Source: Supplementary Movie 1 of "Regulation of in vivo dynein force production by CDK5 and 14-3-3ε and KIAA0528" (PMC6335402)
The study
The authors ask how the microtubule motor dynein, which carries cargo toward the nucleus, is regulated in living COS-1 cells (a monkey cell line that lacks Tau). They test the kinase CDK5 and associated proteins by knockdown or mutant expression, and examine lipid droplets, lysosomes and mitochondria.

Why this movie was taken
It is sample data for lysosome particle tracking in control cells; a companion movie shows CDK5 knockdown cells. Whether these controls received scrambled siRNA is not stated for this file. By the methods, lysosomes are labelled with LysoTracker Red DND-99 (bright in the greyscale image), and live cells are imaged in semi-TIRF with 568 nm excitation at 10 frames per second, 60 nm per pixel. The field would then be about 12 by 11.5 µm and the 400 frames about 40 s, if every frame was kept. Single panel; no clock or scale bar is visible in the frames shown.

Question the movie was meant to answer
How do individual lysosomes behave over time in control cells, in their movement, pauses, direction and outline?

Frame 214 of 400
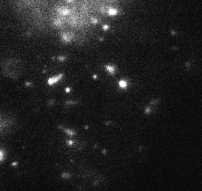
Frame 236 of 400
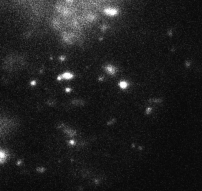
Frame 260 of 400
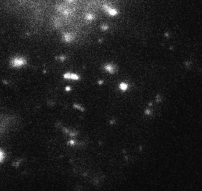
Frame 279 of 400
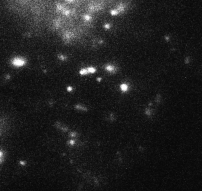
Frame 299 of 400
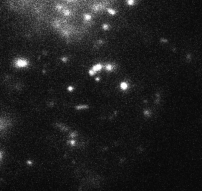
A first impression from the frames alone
Lysosomes use nearly the same path in opposite directions about ten seconds apart. Frames: a faint lysosome runs one way along a shallow oblique path (about 206-251) and meets a small lysosome near the path's end. The two overlap and part. One of them later steps and then runs back (about 320-377). Positions read from the contact sheets fall along the same line within roughly 0.15-0.3 µm, and the return ends near where the first runner had paused. The notes describe these as separate events. Because the two blurred together around frame 260, the returning lysosome may be either partner, so this could be a round trip by one organelle. Known: a single microtubule carries dynein one way and most kinesins the other. Inference: if this is one microtubule, one of the two runs is dynein-driven even though both look sideways. The pair would then compare motors on the same track better than the presumed nuclear direction can.

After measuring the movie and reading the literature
Two lysosomes take neighbouring paths in opposite directions
In one event, two different lysosomes crossed the same strip of a cell in opposite directions 10-17 seconds apart along paths about 0.2 micrometre apart, which more likely means two neighbouring tracks than one shared track, though the film cannot settle it.

What this film cannot show comes first: there is no microtubule image and no polarity marker, so neither the number of tracks nor the motors can be decided. What follows rests on one event in one control cell.

The first reader saw two lysosomes use nearly one path in opposite directions and suggested a shared microtubule, perhaps a round trip by one organelle. Both runs are real. A dim, broad lysosome moves leftwards at frames 198-250 and a compact one moves rightwards at frames 335-377, 10-17 s apart at equal positions. It is the only opposed pair of different lysosomes sharing more than 2 um among 28 runs.

The round trip is unlikely. The two blur at frames 254-260, but the broad object comes out on the far side at similar width and speed and goes on towards the field edge, while the compact one is back at its own place by frame 261 and has its old width and brightness by frame 277. The compact one nearly disappears during the pass, which leaves some doubt; it had also dimmed strongly earlier without a visible neighbour.

The shared track is weaker than it looked. The paths are offset to one side by 185-266 nm in 7 of 8 bins and converge at the right end, where their headings differ. Maximum projections agree. In three cases where a lysosome retraced its own path, the offset was smaller, 14-99 nm. Several results temper this. One retrace had its own steady one-sided offset near 100 nm. Another lysosome, linked as one object and passing twice in one direction, was off by up to 176 nm. The control overlaps are short. Drift without a fiducial might explain up to about a quarter of the offset. So long an opposed overlap is also rare in a crude random-placement null (p~0.02).

On balance two neighbouring microtubules or a loose bundle are favoured (about 60%), with one filament carrying cargo on opposite sides, or shifted in between, as the serious rival (about 33%).

The knockdown movie has no comparable pair among only 11 runs. The paper reports runs and reversals in aggregate (Supplementary Fig. 3), and I found no comparison of paths there. Endolysosomes passing, switching and reversing among microtubules mostly under 250 nm apart are described with microtubules visible in PMC5482975, and back-and-forth vesicle movement on one microtubule in PMC10195829. This is an ordinary event of a known kind.

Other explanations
(1) One microtubule, opposite motors, cargoes on opposite sides or filament displaced in between (~33%). For: shared curve over ~2.5-3 um; so long an opposed overlap is rare if runs are placed at random (0.02 expected, p~0.02; one pre-selected region, and the null ignores microtubule alignment); offsets up to 176 nm within one linked lysosome. Against: offset larger than in 3 of 3 reversals and the different end headings. 
(2) Round trip with swapped identity during the blur at 256-260 (~4%). For: the resident almost vanishes there (fitted flux ~130-1100 against ~2500, degenerate fit). Against: runner keeps its speed and width, resident returns to its place; the resident dimmed as much before without a visible neighbour (amplitude 31-161). 
(3) Drift or tracking error makes the whole offset (~3%). Against: at most ~1 of ~4 px by my estimate; maximum projection agrees. For: no fiducial, regions disagree. 
(4) Passive flow: rejected, neighbours do not follow.

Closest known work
PMC5482975 (opened by word search), nearest: endolysosomes with super-resolved microtubules; they pass, pause, switch or reverse at intersections, separations are mostly <250 nm, and vesicles reposition around the filament on meeting another vesicle. Same: lysosomes getting past each other, similar lane spacing. Differs: microtubules seen; not about opposed reuse of one path. 
PMC10195829 (opened by word search): single vesicles move back and forth on a visible microtubule and turn after collisions. Same: opposed movement on one track. Differs: EGF-containing vesicles, tubulin imaged. 
PMC5746200 (abstract only): oppositely oriented microtubules in dendrites, in bundles of like orientation. 
PMC9452499, PMC3240744 (abstracts only): lysosomes move both ways on microtubules. 
Left as new: only this one unassigned event.

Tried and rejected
Round trip: disfavoured by width, speed and place through the meeting. Encounter-triggered dimming: resident dims as much earlier. My own earlier statement that drift has the wrong sign: withdrawn, since rightward drift on a sloping path can account for part of the offset. Clear crossing of paths: weakened to convergence. Track reuse as a general property: 5 different-object pairs against 2.15 expected (p~0.06), only 1 of 5 opposed, 2 of 5 simultaneous; knockdown 0.

